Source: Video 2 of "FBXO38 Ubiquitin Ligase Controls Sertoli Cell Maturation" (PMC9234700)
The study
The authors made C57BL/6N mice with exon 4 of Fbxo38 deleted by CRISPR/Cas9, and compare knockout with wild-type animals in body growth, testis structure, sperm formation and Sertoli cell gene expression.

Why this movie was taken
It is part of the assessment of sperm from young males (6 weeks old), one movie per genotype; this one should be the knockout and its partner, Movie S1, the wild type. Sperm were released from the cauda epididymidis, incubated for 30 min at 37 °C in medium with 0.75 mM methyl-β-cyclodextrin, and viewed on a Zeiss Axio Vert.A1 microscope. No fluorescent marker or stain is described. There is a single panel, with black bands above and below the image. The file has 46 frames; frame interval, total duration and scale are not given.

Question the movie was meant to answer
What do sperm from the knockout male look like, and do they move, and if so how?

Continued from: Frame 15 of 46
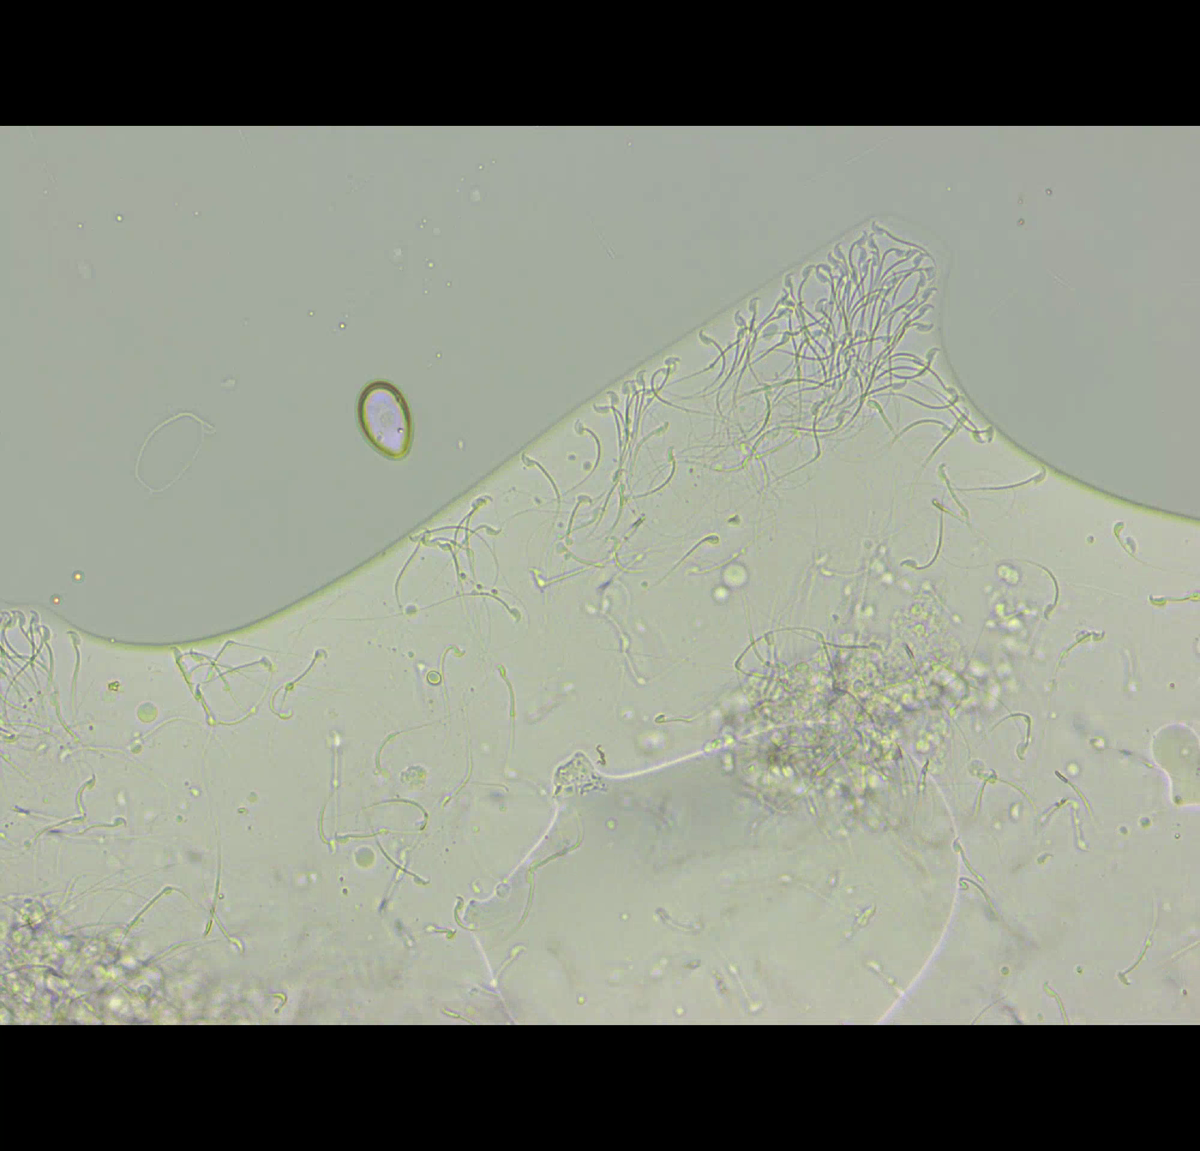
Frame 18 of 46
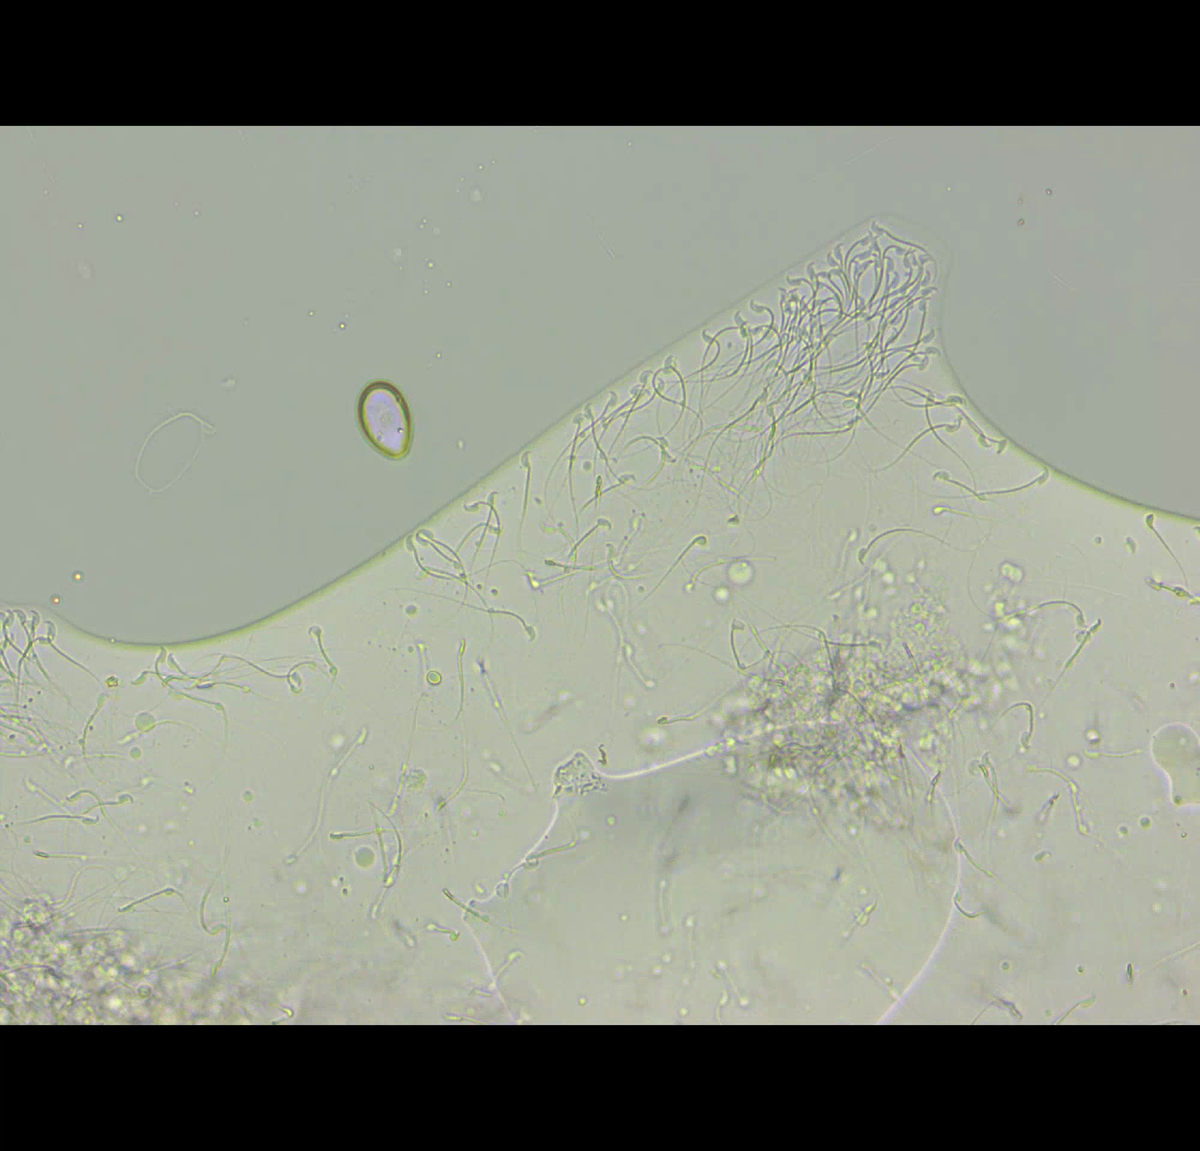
The sperm above the clump show reversing beats, so their flagella can bend strongly to both sides. The J-shaped cell there opens to nearly straight, then arches the opposite way, while its head moves across the top of the clump. Its neighbour beside the round bodies unbends from its deep arc, and its curvature also reverses as its head swings round and edges outward. I therefore read too much into one-sided bending earlier: those arcs look like phases of an alternating beat, and hyperactivation remains unproven.

Beyond the round bodies, along the far flank of the fluid, a free sperm swims head first up to the boundary and stops there with its head against it and its tail trailing inward. An arrival by swimming supports the idea that boundary sperm are trapped swimmers, without excluding gathering by a meniscus in the main tuft.

Below the hairpin-bent cell, the two sperm at the round body bring their tails together again, two hooked heads showing side by side without leaving. To the lower right, the crossing sperm draws away from the still one, whose swelling stays with it. The hairpin persists with only slight shifts, and so does the corner of the angled sperm on the clump. At the peak, tails again re-form behind trapped heads.

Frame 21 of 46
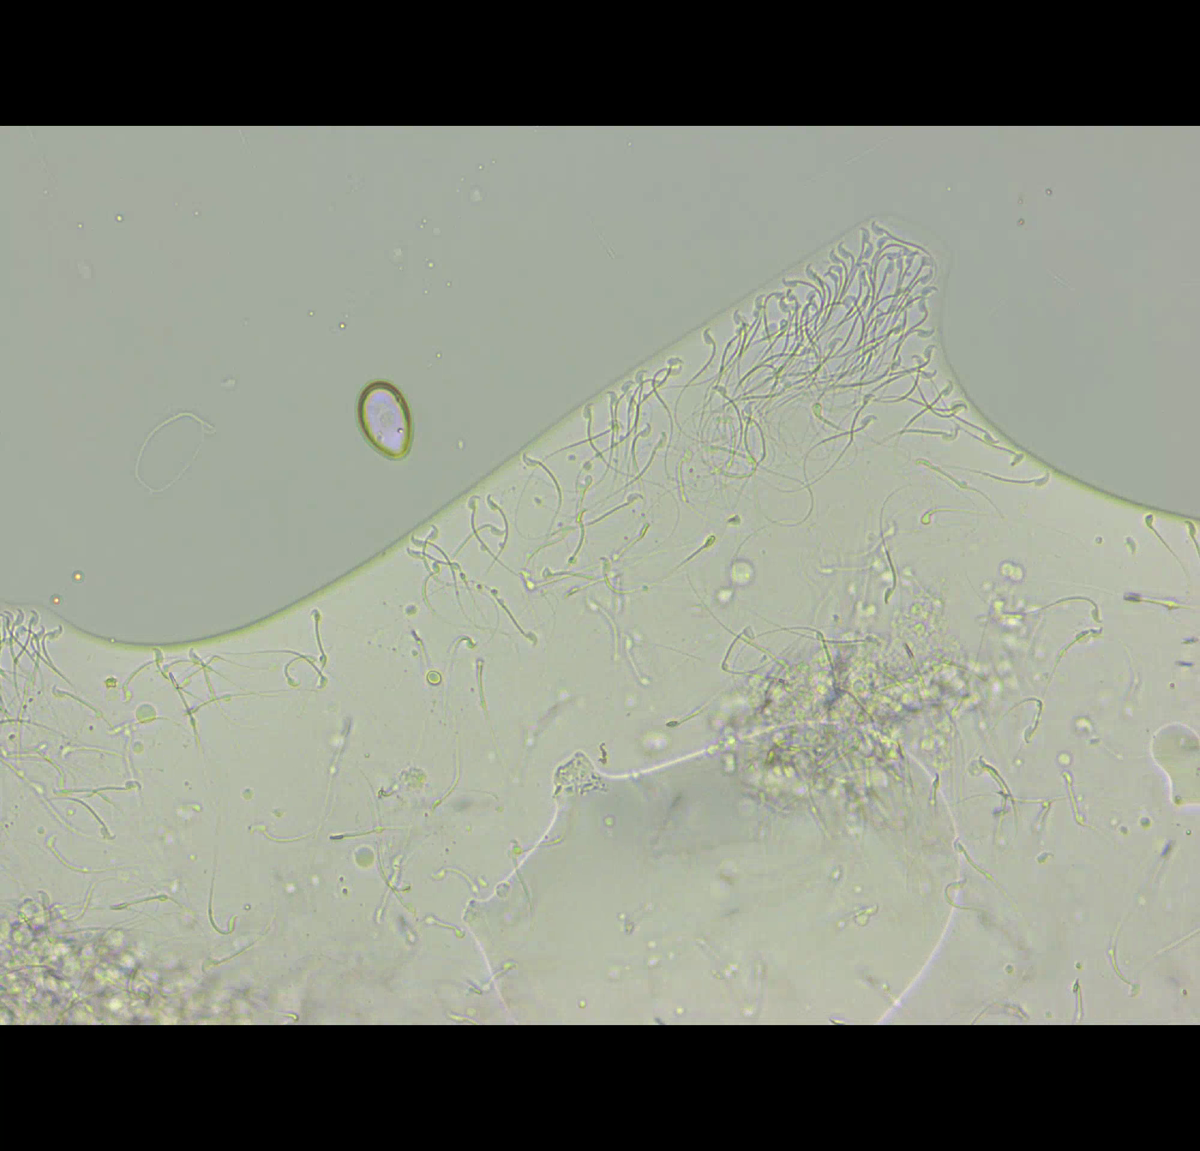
The sperm beside the round bodies right of the clump keeps oscillating and inching forward: its arched flagellum flips into a straight diagonal, levels out, then arches almost as before, while its head gains about half a midpiece length and comes up against the head of a second, nearly stationary sperm. Its tail still trails over the round bodies, but the gain argues against its being held by the tail. The sperm above the clump swings its trailing arch round and turns its head down toward the clump, advancing about one midpiece length, which combines steering with propulsion.

The hairpin-bent cell is better described as persistently bent than immobile: its midpiece tips slightly toward the clump and its thinner limb curls downward while the sharp bend remains. This could reflect weak beating beyond the bend, although nudging is possible. Below it, both sperm remain at the round body. To the lower right, the still sperm keeps its swelling and its straight midpiece, now clear of other cells.

At the peak of the fluid edge, crossing tails become more nearly parallel behind still-packed heads. Crowding or fluid coupling might align them, but one brief rearrangement does not establish synchronised beating.

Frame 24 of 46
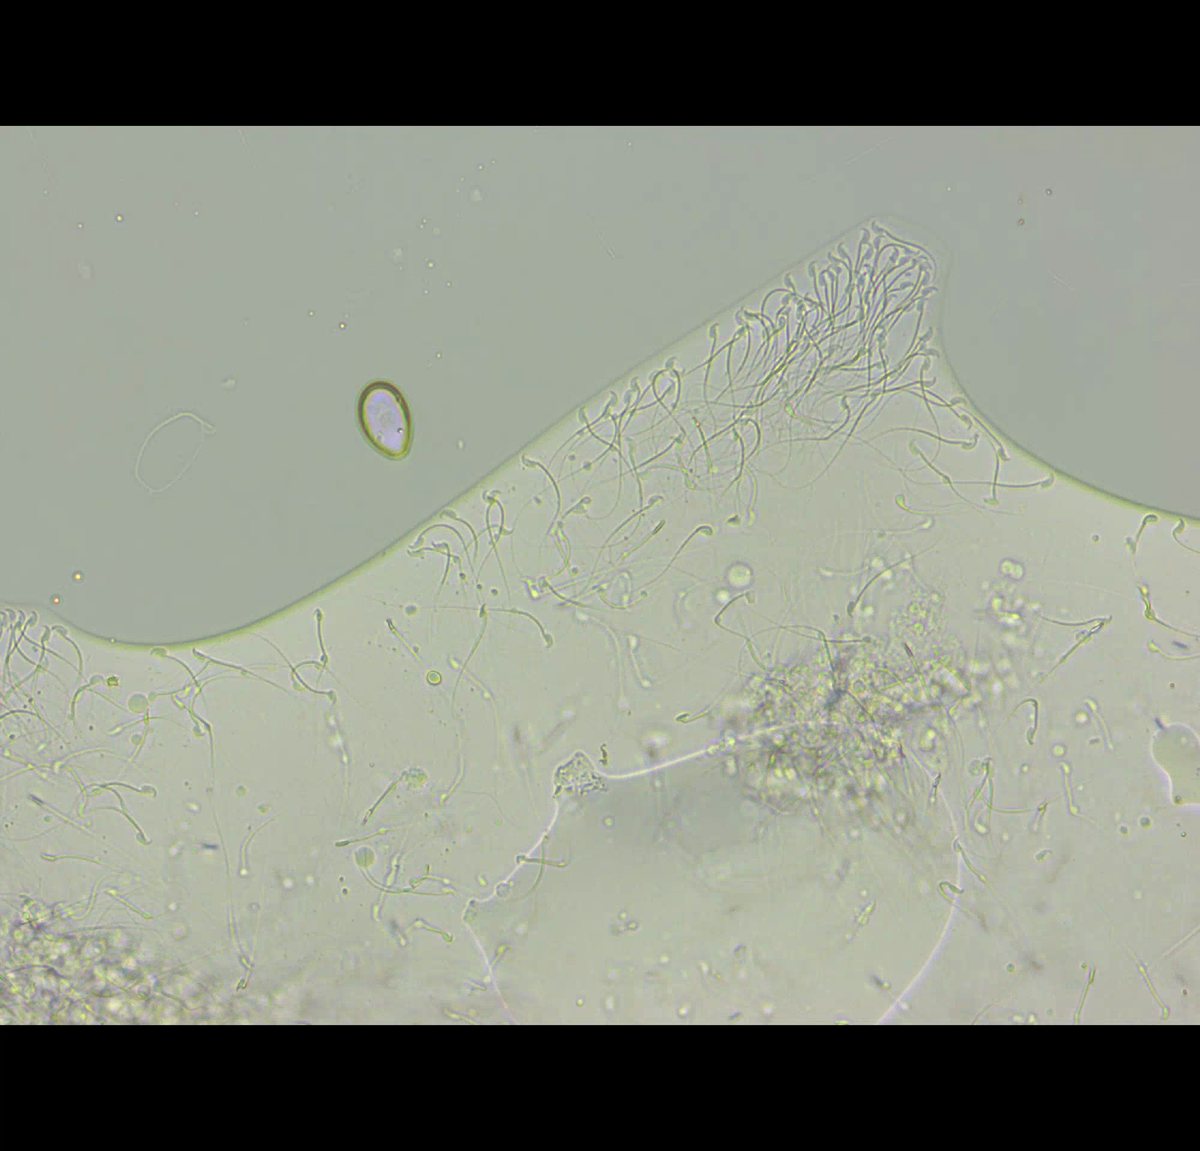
The angled sperm on the clump now leaves it. Its corner lifts clear of the margin and moves about one midpiece length toward the fluid edge, with the bend leading and the head held off to the side. Its flagellum must therefore be driving it beyond a bend that never opens. In mouse sperm with hairpin flagella from another mutation, the midpiece does not beat, the rest of the tail does, and the cell travels backward (PMC9941515); this cell behaves similarly, but the cause of its bend is unknown.

Right of the clump, the creeping cell deepens its arch, swings its midpiece steeply upward, then lies nearly straight, its head staying close to the stationary sperm's head but edging past it. Contact there may slow it; overlap is not excluded. Farther right, another sperm pivots sharply at a swelling about one midpiece length behind its head, possibly a retained cytoplasmic droplet that makes the tail hinge there.

Above the clump, the steering cell sweeps its tail to the opposite side while its head shifts along the clump margin. The hairpin-bent cell remains bent, and trapped heads at the fluid edge still beat without escaping.

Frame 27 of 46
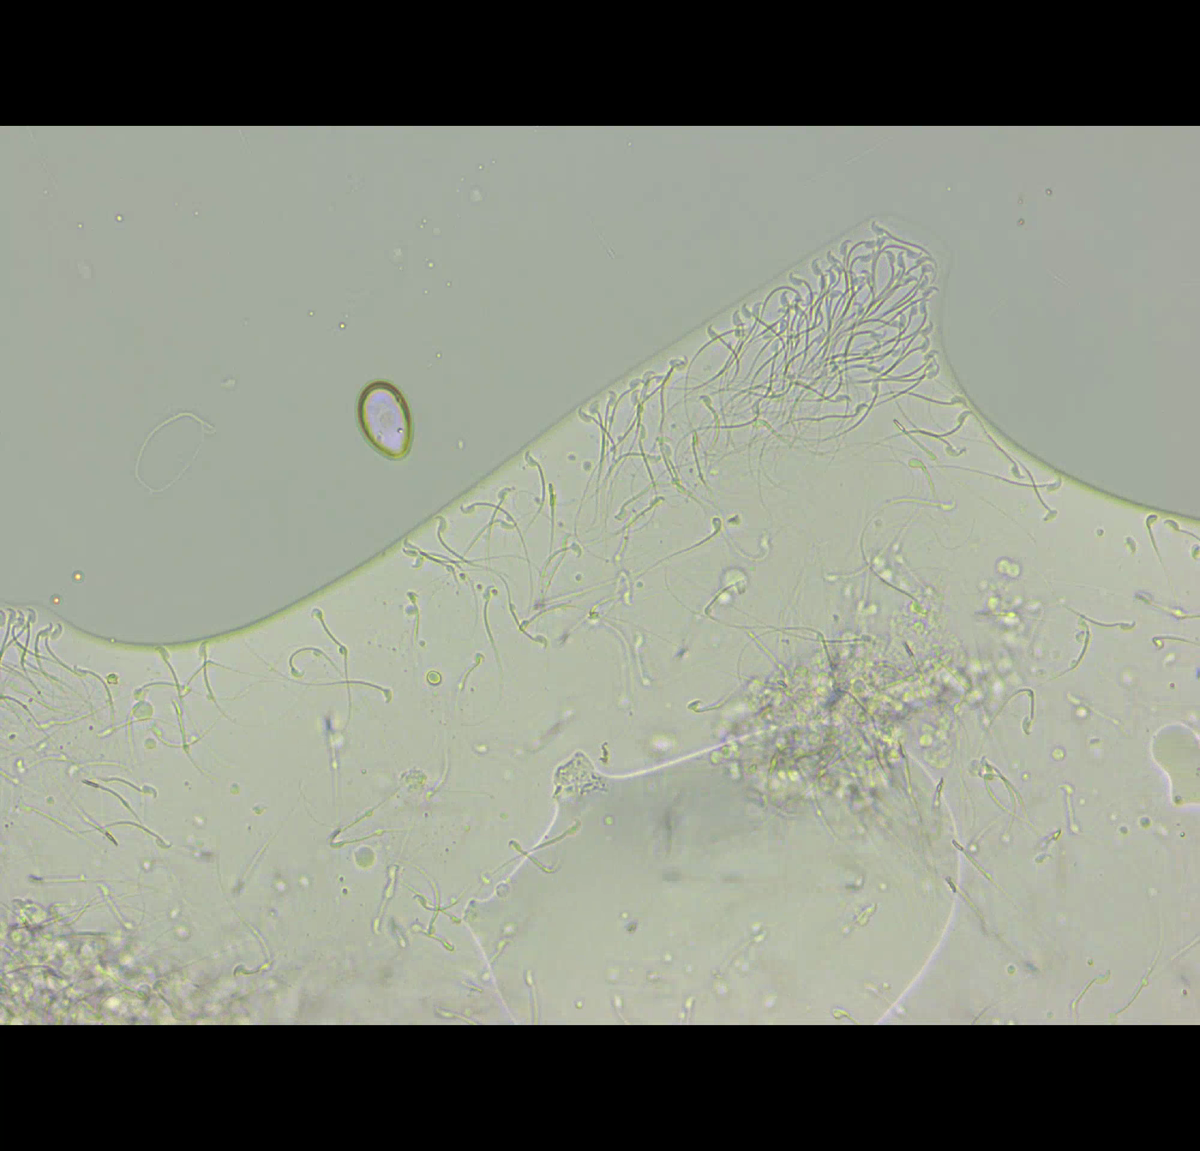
The sperm above the clump is steering and travelling by beating. Its trailing tail sweeps into a deep arc on the opposite side, then partly straightens as the head swings from facing down and back to facing outward along the clump. The head covers about one and a half midpiece lengths in doing so, so the turn converts into real progress.

Right of the clump, the sperm whose head lay against a stationary neighbour passes beyond it and draws its tail after it. Its earlier hold-up was therefore a transient contact, or only an overlap. Farther right, it nears the sperm with the swollen tail; that swelling keeps the same distance behind the head as the cell turns, so it belongs to the cell and is not a crossing. A retained droplet is the likeliest reading.

The angled sperm that left the clump reaches the large round body beyond it, its corner still leading and unopened. At the small round body, several flagella now cross, so their loops should not be read as one cell folding. The hairpin persists. At the peak, many tails arch similarly behind trapped heads, consistent with crowding-induced alignment but not proof of synchrony.

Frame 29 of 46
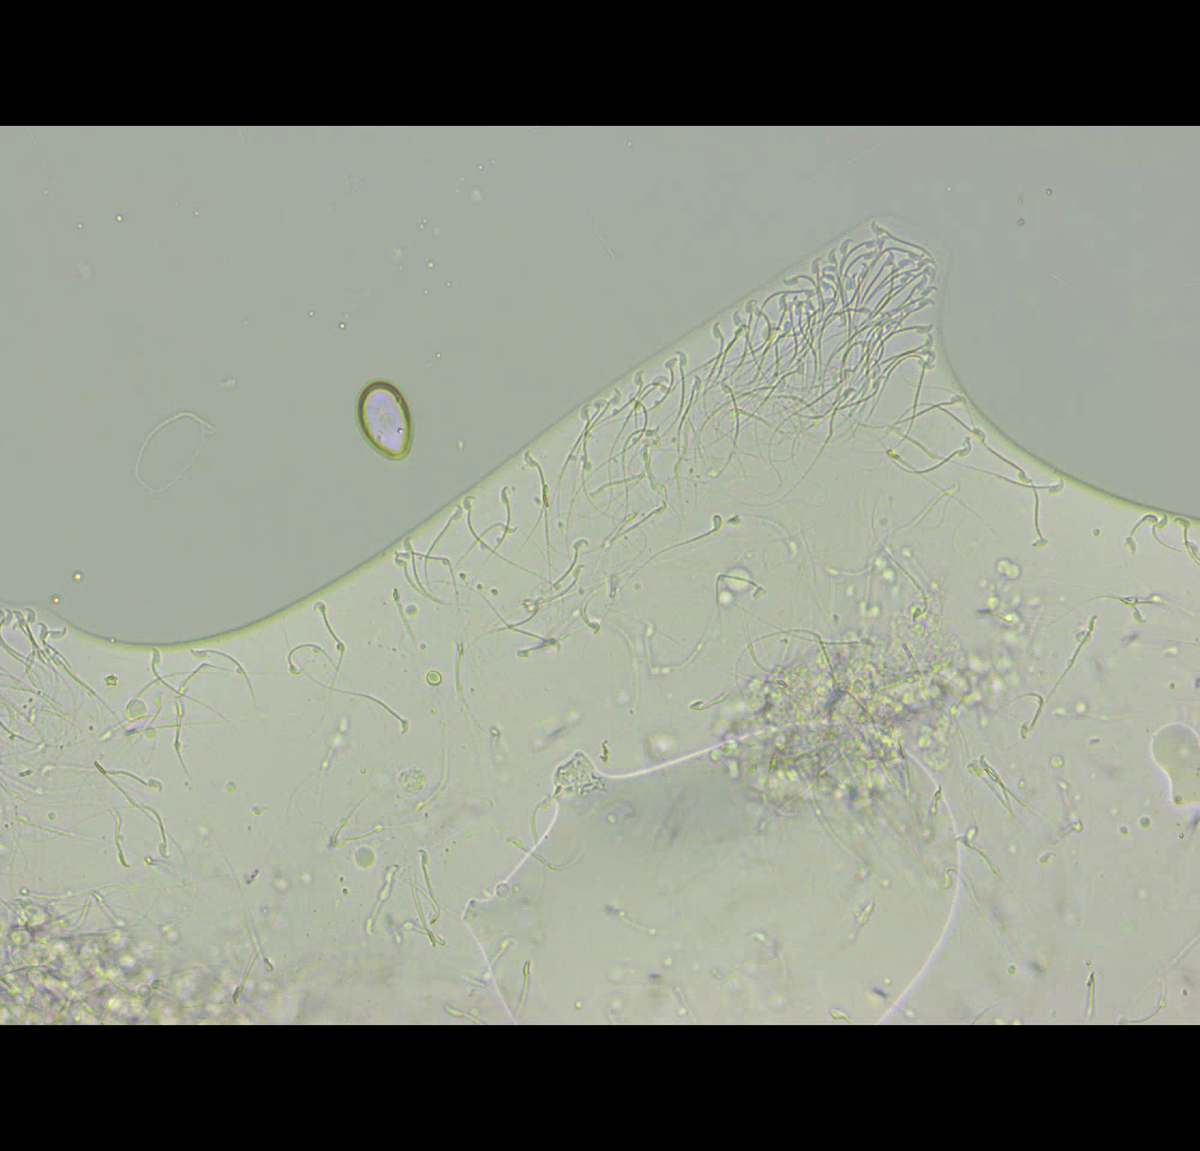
Many of these sperm keep rolling and flexing around nearly fixed positions, though a few are making ground. Below and to the right of the clump, two neighbouring cells turn from thin, dark profiles into hooked ones with little displacement. Rolling best explains this, since a change of focus alone would not expose the hook. At the round body below the hairpin-bent cell, the flagella come to lie nearly parallel; more than one head is visible there, so this is several cells aligning rather than one folding.

Farther right, the sperm travelling away from the clump crosses the one with the swollen tail, and together they make what looks like a single straight line. Above the clump, the steering sperm straightens its tail while its head stays by the round bodies, suggesting they obstruct or briefly hold it. The angled sperm pushes on past the large round body, bend first, by nearly another midpiece length. The hairpin cell tilts but does not unbend.

On the far flank of the fluid, a second sperm now lies against the boundary beside the earlier arrival, so trapping continues there. At the peak, tails swing behind trapped heads.

